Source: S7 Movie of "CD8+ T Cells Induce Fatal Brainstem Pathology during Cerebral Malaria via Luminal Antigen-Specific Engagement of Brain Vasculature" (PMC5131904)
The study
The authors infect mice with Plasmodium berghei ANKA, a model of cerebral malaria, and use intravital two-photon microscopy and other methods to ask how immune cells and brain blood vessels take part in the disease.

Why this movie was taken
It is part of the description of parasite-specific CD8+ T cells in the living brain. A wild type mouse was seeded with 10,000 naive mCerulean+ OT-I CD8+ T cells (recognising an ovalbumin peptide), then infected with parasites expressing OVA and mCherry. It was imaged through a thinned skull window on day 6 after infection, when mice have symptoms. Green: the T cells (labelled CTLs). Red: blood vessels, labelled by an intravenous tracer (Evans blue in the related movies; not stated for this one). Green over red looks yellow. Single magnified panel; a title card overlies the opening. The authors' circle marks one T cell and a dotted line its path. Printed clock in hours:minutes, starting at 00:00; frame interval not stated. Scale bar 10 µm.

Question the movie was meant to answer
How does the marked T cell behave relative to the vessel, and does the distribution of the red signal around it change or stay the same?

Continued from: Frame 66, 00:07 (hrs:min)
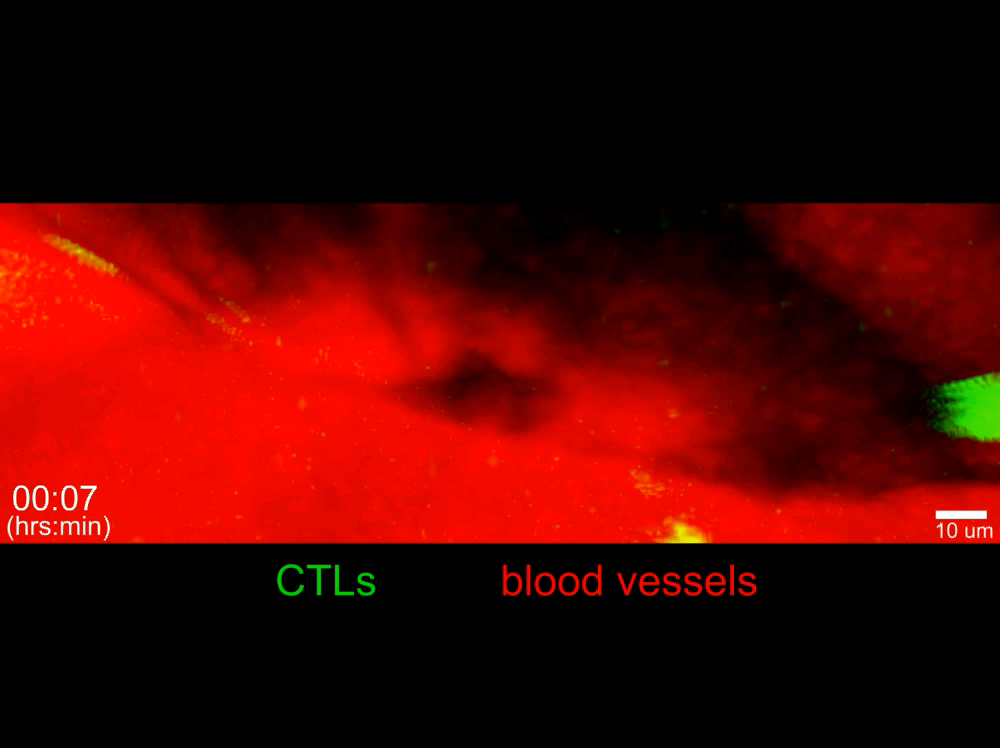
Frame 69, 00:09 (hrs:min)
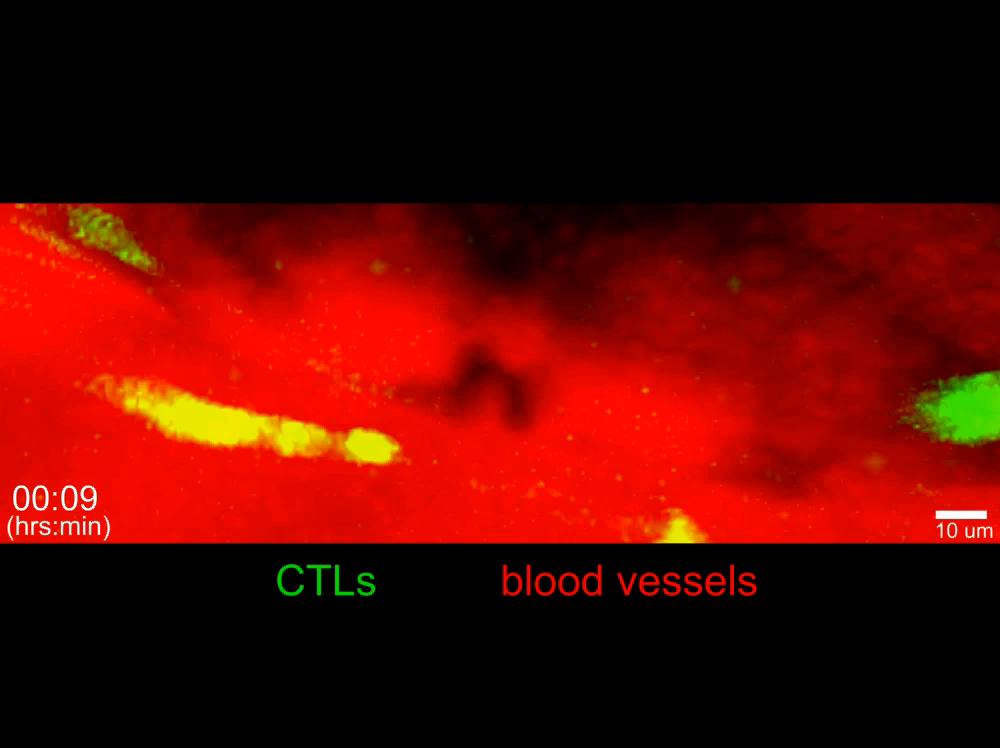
The leak-like tracer now fills tissue beyond the marked CTL's last position, although that cell can no longer be identified from 00:08. The dark tissue between the venule and the neighbouring branch vessel brightens at 00:08 and again at 00:09, while the branch itself changes little and some tissue farther out stays dark. The dark pocket narrows to an arch in place. This fits plasma still escaping and spreading outward. The marked CTL may have detached, crossed the wall or left the imaged depth, so the spread does not depend on its visible presence.

The far-edge CTL moves only about 6 µm per minute here and changes from tapered to blunt; with little tracer beneath it, it lies in tissue outside both lumens. Further back, a CTL now lies just on the tissue side of the wall with little tracer overlap, possibly outside the lumen, though no crossing is seen. The 65 µm segmented CTL signal appears only at 00:09. In the wider view it continues as a dotted line along the vessel, so it is most likely one or a few cells swept along in the blood while the scan was running.

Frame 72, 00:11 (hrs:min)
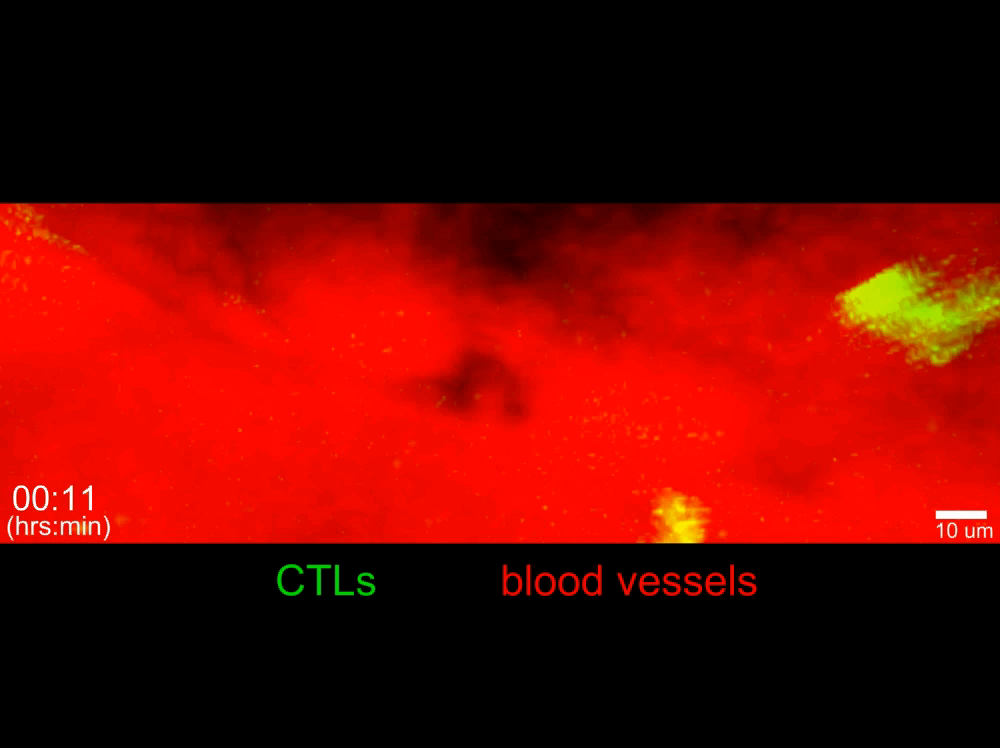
Tracer keeps spreading outward: tissue around the far-edge CTL is dim at 00:09, brighter at 00:10 and brighter again at 00:11. Part of the first step is a rise in signal across the whole view at 00:10, which also lifts the lumen and distant vessels, but the tissue gains more than they do and keeps gaining afterwards. The dark pocket holds its place and fills only partly, so continued plasma escape fits better than sideways movement. The deepest dark tissue still resists filling.

The far-edge CTL speeds up, moving about 11 µm in the first minute and 15 µm in the next. By 00:11 its signal is some 30 µm long with two lobes. The wider view shows one forked cell, so these are probably the body and projections of a single migrating CTL, a change from the compact shape of the slower minutes before.

The CTL just outside the wall further back gains tracer overlap, then is reduced to faint streaks, so overlap cannot place it inside the lumen. The CTL over the lumen stays attached while more of it comes into view, and it turns to lie across the vessel. The marked CTL remains unidentifiable.

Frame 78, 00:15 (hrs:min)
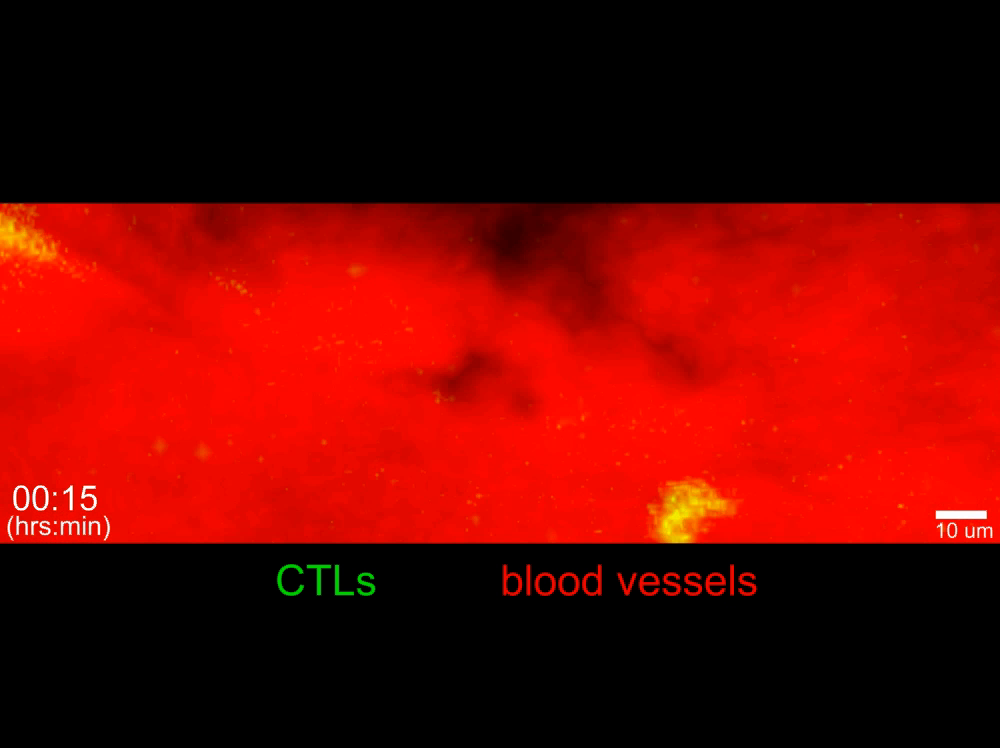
Leak-like tracer stays throughout the perivascular tissue, but its steady outward spread gives way to local fluctuations. The dark pocket stretches at 00:14 and partly returns at 00:15, while a dark band near the far edge comes and goes and a nearby tongue of tissue darkens. Such fast reversals fit small tissue movements better than clearance of leaked plasma. The CTL further back, reduced to streaks at 00:11, is bright again at about the same site by 00:15. It may simply have returned to the imaged depth.

The far-edge CTL forms a broad mass at 00:12 and is two-lobed at 00:13 as it leaves view at about 14 to 16 µm/min. The wider view shows one cell with a compact body and two projections at its rear, the shape of a fast-migrating T cell. The CTL over the lumen stays within about 5 µm of its place and ends as a curved crescent at 00:15, so it is attached yet reshaping, probably probing endothelium. A 55 µm segmented signal crosses the lumen at 00:14 only, consistent with a cell carried by flow.

The marked CTL does not reappear. Its crawl accompanied the start of an apparent, lasting leak, but several CTLs were nearby and causation remains unproven.

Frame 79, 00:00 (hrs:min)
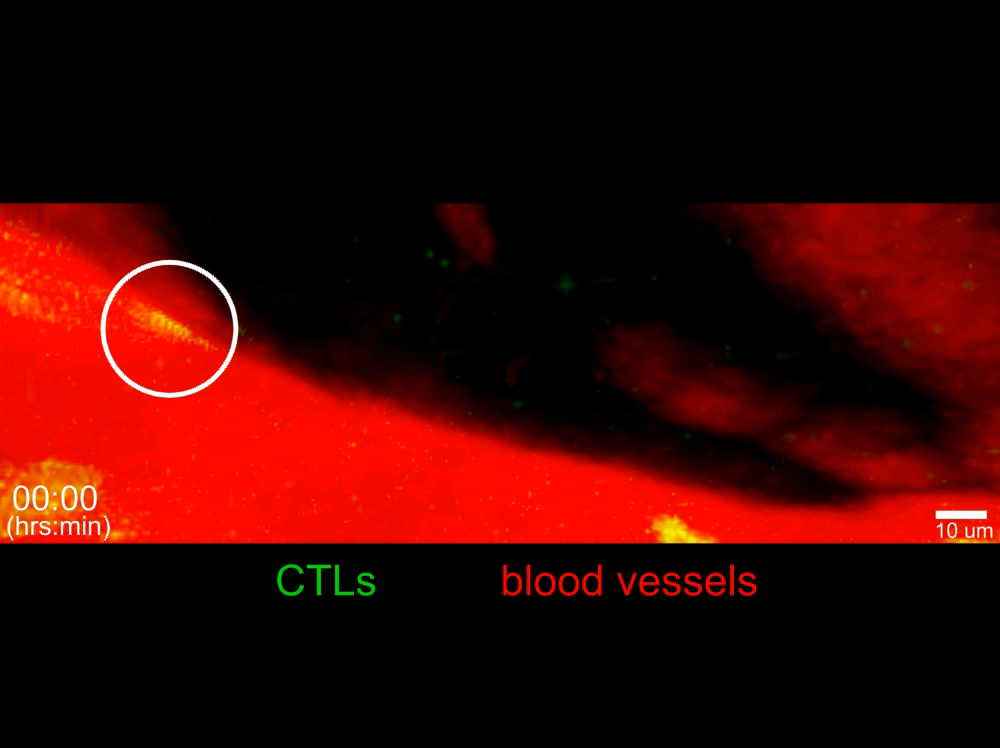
The recording has restarted, so the sharp vessel border at 00:00 is again the starting state and shows no resealing of the barrier. Set against 00:15, it gives the net change: tissue just outside the wall, where tracer fades to almost nothing within roughly 10 µm, later becomes nearly as bright as the lumen. This fits plasma escaping across the endothelium and accumulating outside. A field-wide rise in signal at 00:10 adds to the final brightness, but the border was already lost along most of the wall before that.

The marked CTL again lies stretched along the border, about 20 µm long, with another CTL close behind it and more over the lumen, so it is not the only candidate for affecting this wall. The stationary CTL overlaps the lumen about 10 µm inside the visible border, so it is probably attached to the vessel's roof or floor. It shifts by no more than about 10 µm over 15 minutes, consistent with firm adhesion, while the marked cell travels ten times as far.

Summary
Parasite-specific CTLs interact with the endothelium of a large surface brain vessel, probably a venule or vein, whose sealed wall should hold plasma inside. At 00:00 tracer is largely confined to the lumen, and the marked CTL lies stretched along its border. It crawls about 100 µm along the wall by 00:07, at roughly 10 to 20 µm/min. Perivascular OT-I cells in this model are far slower, about 2 µm/min (PMC4643016), so this fits integrin-based crawling, probably on the luminal face; in the paper's antibody movie, far fewer CTLs remain in the vessels after LFA-1 and VLA-4 are blocked. The wall looks intact until 00:03. At 00:04 tracer haze appears beside and behind the cell, by 00:06 it has overtaken the cell, and by 00:07 it is nearly as bright as the lumen. The marked CTL cannot be identified from 00:08, yet tracer spreads outward until about 00:11, then fluctuates locally to 00:15 without the border returning. Part of the step at 00:10 is a rise in signal across the whole view. Plasma probably escapes across the endothelium. Loosened junctions are likely, although total junction protein was unchanged in one study of this model (PMC4256476). Meanwhile one CTL stays held over the lumen, others are swept past in the blood, and one branched CTL migrates through the tissue and out of view. Later returns to 00:00 are replays, not barrier repair; the last draws the marked cell's path only as far as its 00:07 position.

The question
The marked CTL crawls along the vessel border without a visible stop from 00:00 to 00:07, and no crossing of the wall is seen. The tracer distribution around its path changes: sharply bounded to 00:03, hazy beside and behind the cell at 00:04, ahead of it by 00:06, and widespread at 00:09 to 00:11. Leakage is the best reading. In the paper's wider view of the same recording, neighbouring vessels shift by 2 µm or less and keep their outlines while this wall is lost, so focus or tissue movement is not the main cause. The movie does not show that this CTL caused the change. Other CTLs were near, haze reached stretches of wall the cell had not yet reached, and the second large vessel carried CTLs over the same minutes without comparable leakage. The presence of CTLs is therefore not enough by itself.

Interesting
1. In a narrow side vessel that meets the venule, tracer columns separated by dark gaps creep toward it at about 12 to 20 µm/min and fade as the leak begins. The slow sliding is clear; that the gaps are blood cells and the fading is compression are guesses. Labelled red cells and leukocytes, with line scans of flow, would test this.

2. One CTL stays within about 10 µm for 15 minutes and ends as a curved crescent, while the marked cell crawls. It may be held by antigen on endothelium. The arrest is clear, the reason a guess. Acute MHC class I or LFA-1 blockade, OVA-negative parasites and a calcium reporter could separate antigen recognition from adhesion.

3. A dark pocket beside the vessel shrinks to an arch by 00:09 and keeps its place while surrounding tissue fills. A cell or matrix barrier may exclude tracer there. I am moderately sure of the pattern and unsure of its cause. Astrocyte, macrophage or collagen labels, and tracers of different sizes, would test this.

